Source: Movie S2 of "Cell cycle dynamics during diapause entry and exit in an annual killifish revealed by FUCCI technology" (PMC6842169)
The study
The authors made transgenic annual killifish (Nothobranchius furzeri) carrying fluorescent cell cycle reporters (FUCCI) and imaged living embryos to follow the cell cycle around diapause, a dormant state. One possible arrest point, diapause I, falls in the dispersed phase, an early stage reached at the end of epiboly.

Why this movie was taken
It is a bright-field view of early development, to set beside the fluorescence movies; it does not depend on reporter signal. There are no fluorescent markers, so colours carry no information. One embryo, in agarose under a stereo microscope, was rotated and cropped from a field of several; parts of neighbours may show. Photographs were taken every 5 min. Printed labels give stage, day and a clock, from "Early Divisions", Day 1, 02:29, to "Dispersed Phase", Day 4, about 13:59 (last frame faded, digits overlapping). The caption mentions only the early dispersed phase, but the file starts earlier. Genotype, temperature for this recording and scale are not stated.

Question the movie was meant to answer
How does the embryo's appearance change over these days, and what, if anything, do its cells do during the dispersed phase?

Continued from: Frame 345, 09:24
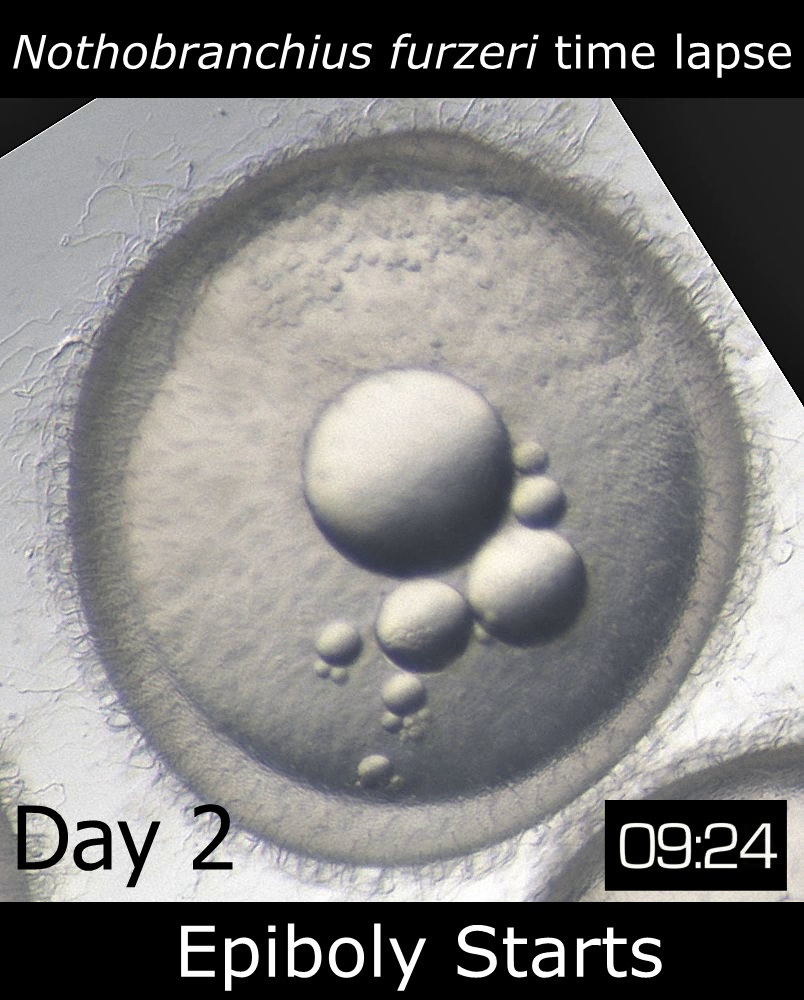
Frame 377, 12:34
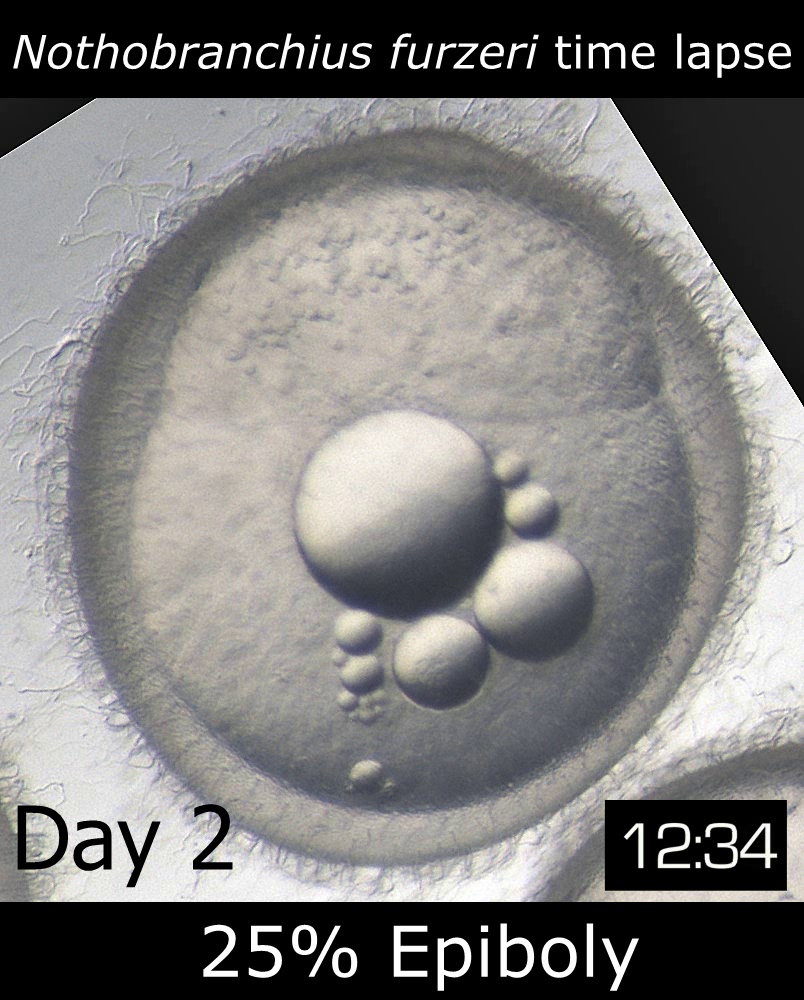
Epiboly is now clearly under way: the blastoderm margin advances toward the vegetal pole and lies about two-fifths of the way down the facing yolk by 12:34. The edge first seen on the flanks becomes traceable as a faint line across the facing yolk, just ahead of the largest droplet. The yolk also gains a slight shoulder where the margin meets it, suggesting tension along this edge; in other teleosts, actomyosin in the yolk syncytial layer helps pull it forward.

Rounded cells behind the margin spread wider and stand farther apart, leaving a smoother zone before the edge. They are probably deep cells lagging behind the enveloping and syncytial layers, an early sign of the uncoupling typical of annual killifish. Some separation could simply reflect stretching of their substrate, so active wandering remains unproven here.

In the yolk, the largest droplet moves vegetally while two small clusters shift inward and join without fusing; these opposing motions argue against simple egg rolling.

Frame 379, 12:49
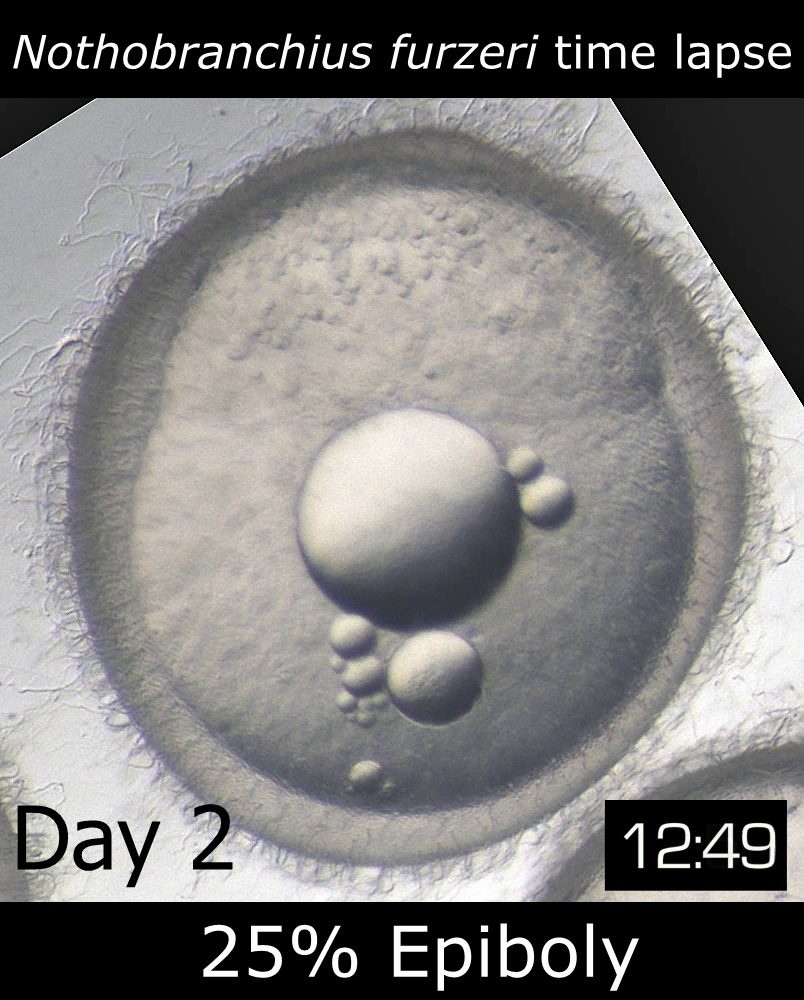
The yolk's lipid stores consolidate again as the largest droplet absorbs its biggest neighbour within 15 minutes. That neighbour vanishes while the largest widens by about 6%, close to the 7% expected from adding the two volumes, and its centre shifts toward the lost droplet. The surface film between them probably ruptured, and surface tension then rounded the product. The flanking pair of small droplets moves outward with the expanding surface. The remaining large droplet slides vegetally until it meets the small cluster, which barely moves and stays unfused. These are local displacements around one fusion, so the largest droplet's shift here says nothing about epiboly.

In the blastoderm, the rounded, probable deep cells change their spacing slightly and a few look more distinct, but over so short an interval I cannot separate wandering from stretching of the layer beneath them. The faint margin does not measurably advance, as expected for slow epiboly over 15 minutes.

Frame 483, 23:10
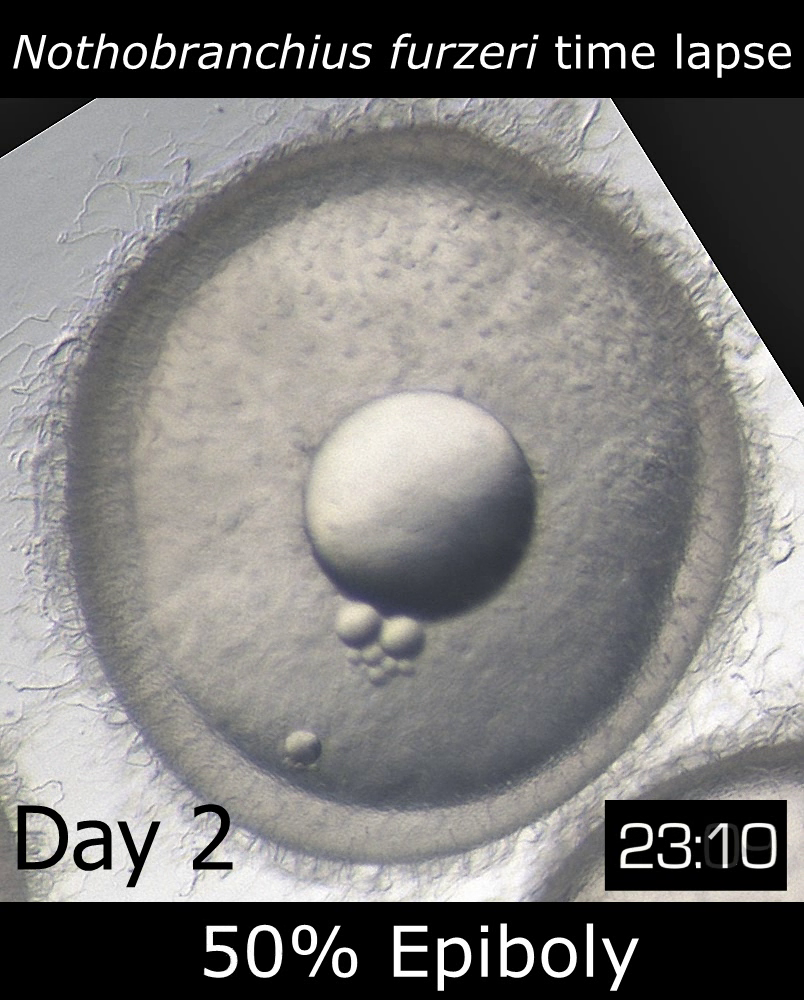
The embryo carries epiboly past the equator while its deep cells come apart. The margin descends slowly, from about two-fifths of the way down the facing yolk to nearly half by 19:49 and a little beyond by 23:10. Its shoulder on the yolk edge fades, perhaps because the margin is passing the yolk's widest part, but its faint line persists. A fixed speckle belonging to the chorion, already present over bare yolk on Day 1, lies over this tissue, so only bumps that move against it count as cells.

Those cells, probably deep cells, go from clusters to evenly scattered singles behind the margin. From frame to frame most can be matched, and neighbours shift slightly relative to one another, so clumps break up as well as stretch. Loss of adhesion and some active movement probably add to stretching of the substrate.

In the yolk, the small flanking pair fuses by about 14:30. The other large droplet circles the largest and lies against that product by about 18:35. The largest absorbs it at about 22:00 and the product at about 22:50, widening by roughly 3%, as volume addition predicts. The vegetal cluster persists unfused.

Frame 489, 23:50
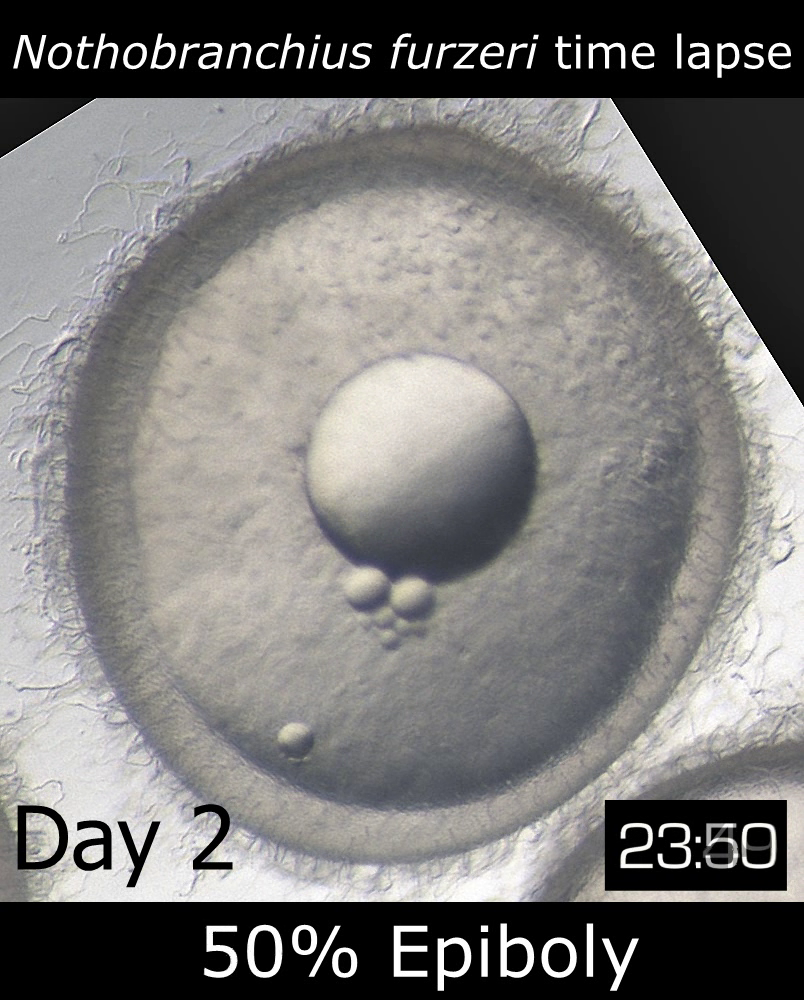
The embryo's main lipid droplet slides steadily toward the animal pole, by about a sixth of its diameter in 40 minutes, beneath tissue that hardly moves. The moving bumps around it, probably deep cells, do not follow: they shift only slightly, each by its own small step. The whole egg rolling would have carried them along with the droplet. No fusion accompanies the shift, and the droplet keeps its size. The vegetal cluster travels with it as a nearly intact group, while the isolated vegetal droplet moves only a little. Buoyancy or slow yolk flow probably drives this. Spreading cell layers could also be displacing yolk, since yolk flows accompany epiboly in zebrafish, but this movie cannot separate these causes.

Because the droplet moves independently of the cells, cells reaching its flanks are weak evidence for spreading; the margin is better. It is still faintly traceable just beyond the equator, but 40 minutes is too short to measure its advance.

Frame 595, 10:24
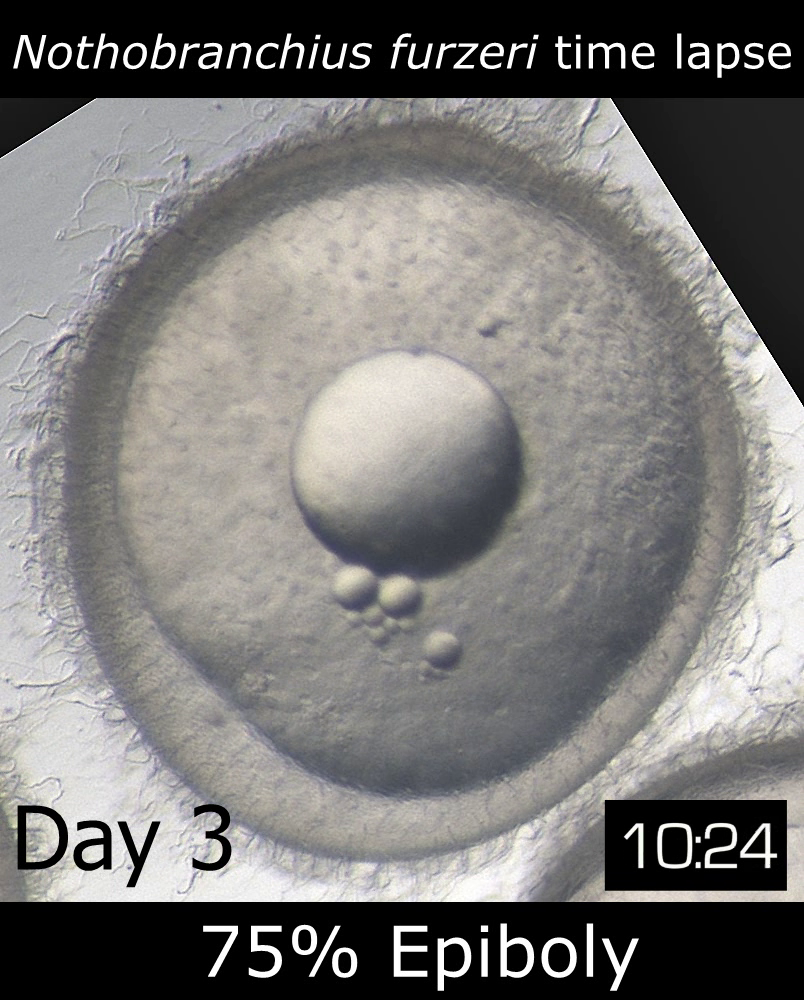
The embryo carries epiboly deep into its vegetal half while its deep cells scatter further. Beneath the fixed chorion speckle the margin is a faint line, about 70% of the way down the facing yolk at 04:09 and about 85% by 10:24. Bumps that move, probably deep cells, follow it: those on the vegetal face more than double between about 03:00 and 10:24, as cells at the animal pole thin into separate singles. Between frames these cells shift relative to their neighbours by about 1% of the largest droplet's diameter per 10 min, about twice the apparent shift of fixed marks, so they probably move on their own as well as being dragged.

From about 06:59 the yolk flattens on one vegetal flank, leaving a distinct shoulder by 10:24. The flat stretch begins close to where the margin meets the yolk outline, so a contracting margin could be squeezing the yolk; a one-sided contraction of the yolk surface is also possible.

A dark clump nears the largest droplet, but by a sideways, back-and-forth path its neighbours do not share.

The isolated droplet travels toward the still unfused cluster with its satellites. The largest droplet barely moves.

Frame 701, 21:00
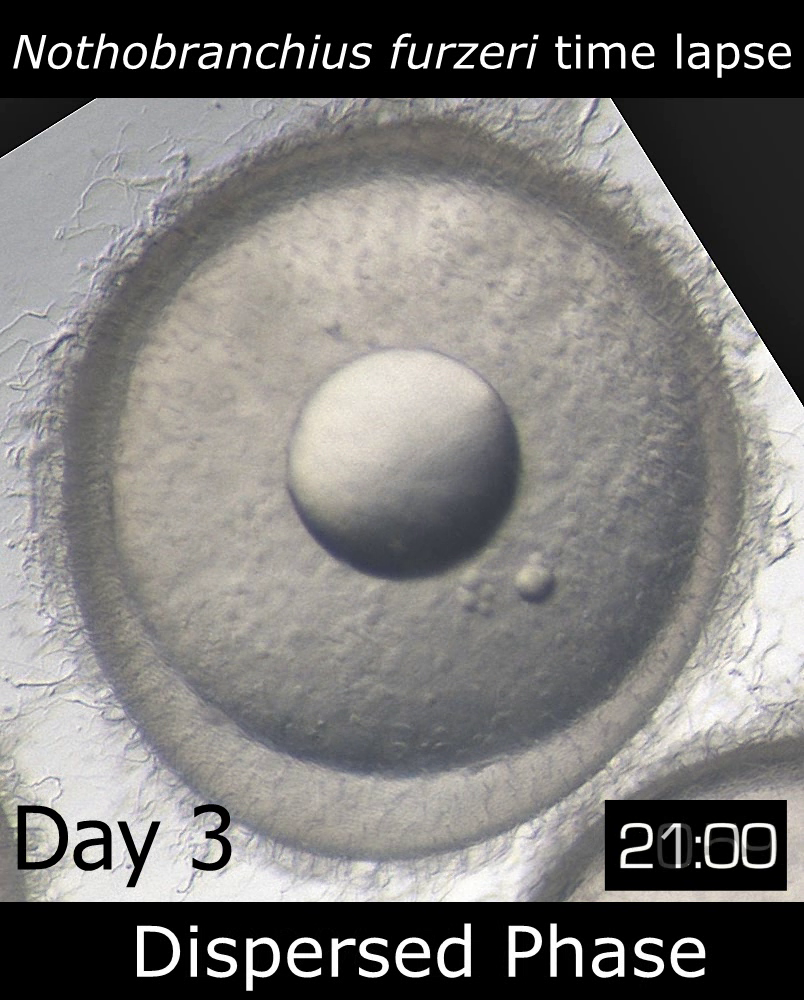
The embryo completes epiboly and enters the dispersed phase, with probable deep cells scattered over the whole visible yolk. The margin line is about 90% of the way down at 11:25 and slips past the vegetal outline by about 13:00, so closure itself happens out of sight. Moving bumps fill the surface behind it to the vegetal edge by about 14:00, while those at the animal pole stay separate. They can be matched between frames and shift relative to one another, so some wandering is likely.

As the margin leaves view, the yolk's flattened flank fills out and its vegetal end draws in, leaving it nearly round by about 17:00. A tense margin passing over the pole and closing would relieve such a squeeze, though a passing contraction of the yolk surface remains possible.

The paired droplets disappear one after the other, by 15:35 and 16:09, probably into the largest, whose expected widening of under 1% is too small to measure reliably. The isolated droplet moves toward the animal pole, then back, which favours changing yolk flow over buoyancy alone.

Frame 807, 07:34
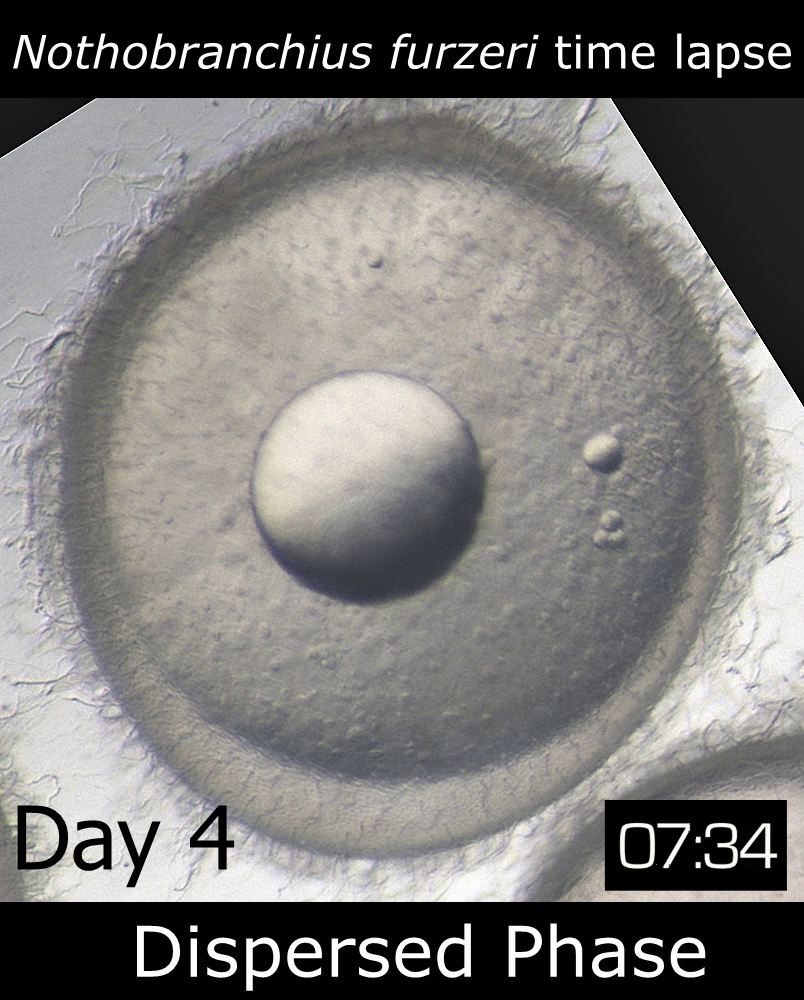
The embryo stays in the dispersed phase, with no sign of reaggregation, and its scattered, probable deep cells keep moving. Against the fixed chorion speckle, over half the moving bumps can be matched across 10 min, far more than by chance. Neighbours shift relative to one another by about 1.3% of the largest droplet's diameter, twice the apparent shift of fixed marks. They probably wander; random wandering of dispersed cells is known in annual killifish (PMC10067630).

The yolk beneath is stirred. The isolated droplet overlaps the largest one's rim around 23:25 to midnight without fusing, moves animalward until about 03:30, then drifts back, and the small cluster follows around the same flank. The largest swings sideways until about 05:00, then about a third of its diameter the other way by 07:34. Cells near the animal pole share almost none of that swing, so egg rolling cannot explain it and shifting yolk flow is likelier. Transient contractions of enveloping-layer cells, reported in another annual killifish (PMC5465322), could contribute.

A small dark body also loops back and forth on a path its neighbours do not share. Wandering does not tell us whether the cells are dividing or arrested in diapause I.

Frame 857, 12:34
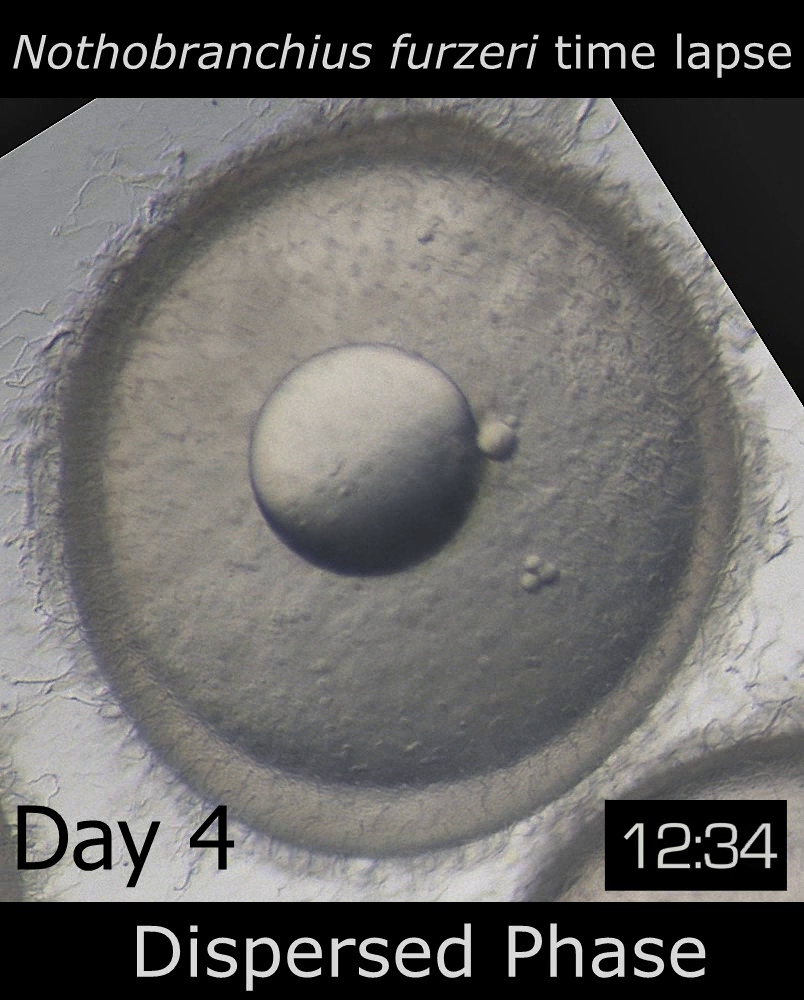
The embryo stays in the dispersed phase: no cells reaggregate and no axis appears, but individual cells visibly change places. Two bumps seen against the smooth face of the largest droplet, probably deep cells, close from about a third to about a tenth of its diameter between 10:24 and 12:34. The rounder one does most of the moving after 12:00. Neither the droplet's own shift nor a turn of the whole egg would bring two such close marks together, so they move independently. Other bumps there may have arrived or simply been revealed by the shifting droplet.

The largest droplet moves vegetally by over a fifth of its diameter by 09:00, then back past its starting point by about 10:30, without growing. Cells near the animal pole drift much less, so changing yolk flow, perhaps driven by contractions of the overlying layers, is likelier than rolling. Meanwhile the isolated droplet comes to lie against the largest one's rim by 11:25 and is unfused at 12:34; the small cluster passes on the vegetal side.

The small dark body keeps its own back-and-forth path. Moving cells and lack of reaggregation still do not establish or exclude diapause I.

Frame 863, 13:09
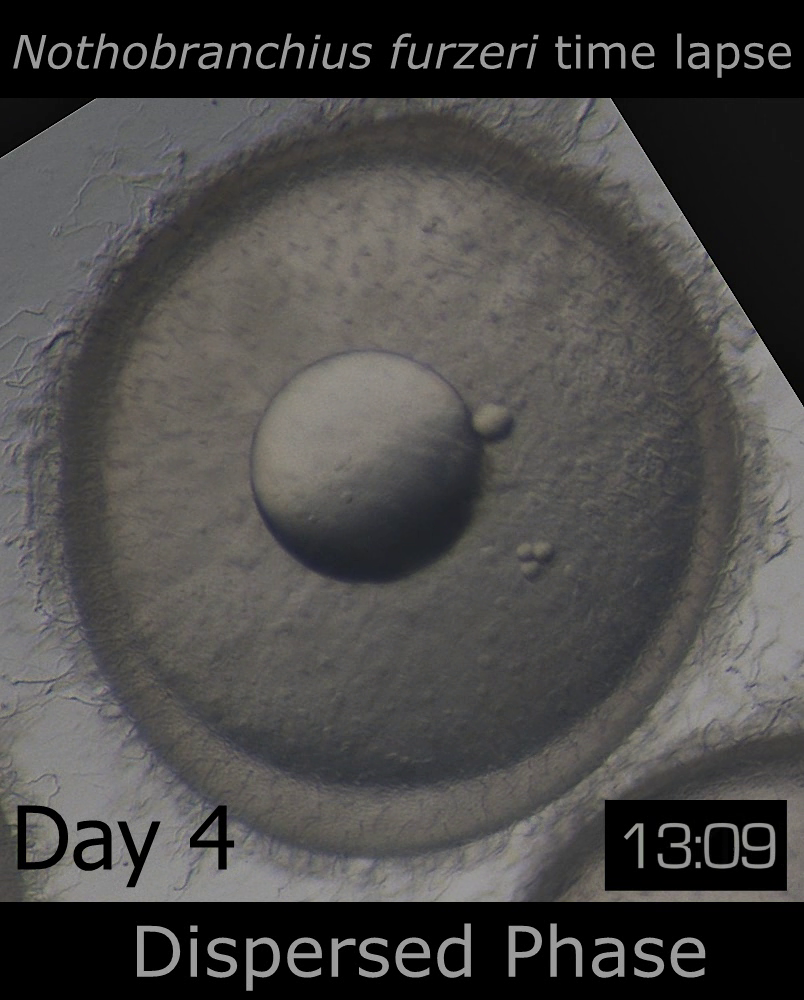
The embryo stays in the dispersed phase, with moving bumps, probably deep cells, scattered over the yolk and no sign of an aggregate or axis. The pair that drew together on the largest droplet's face stays close and separate. The yolk beneath continues to be stirred. The largest droplet slips slightly vegetally while, on one flank, the isolated droplet slides animalward along its rim and the small cluster moves animalward and toward the largest. The cluster's three droplets also turn together by roughly 30°, as objects in a shearing or swirling fluid would. Local yolk flow explains these differing paths better than a turn of the whole egg, though its driving force is not visible.

The dark body near the animal pole steps to and fro sideways while the chorion marks beside it stay fixed, so it moves on its own and is a poor gauge of egg rolling.

The isolated droplet has now touched the largest for well over an hour without fusing, so their surface films are probably still intact. The picture dims as the movie fades, so finer surface texture is no guide to cell behaviour, and arrest remains undecided.

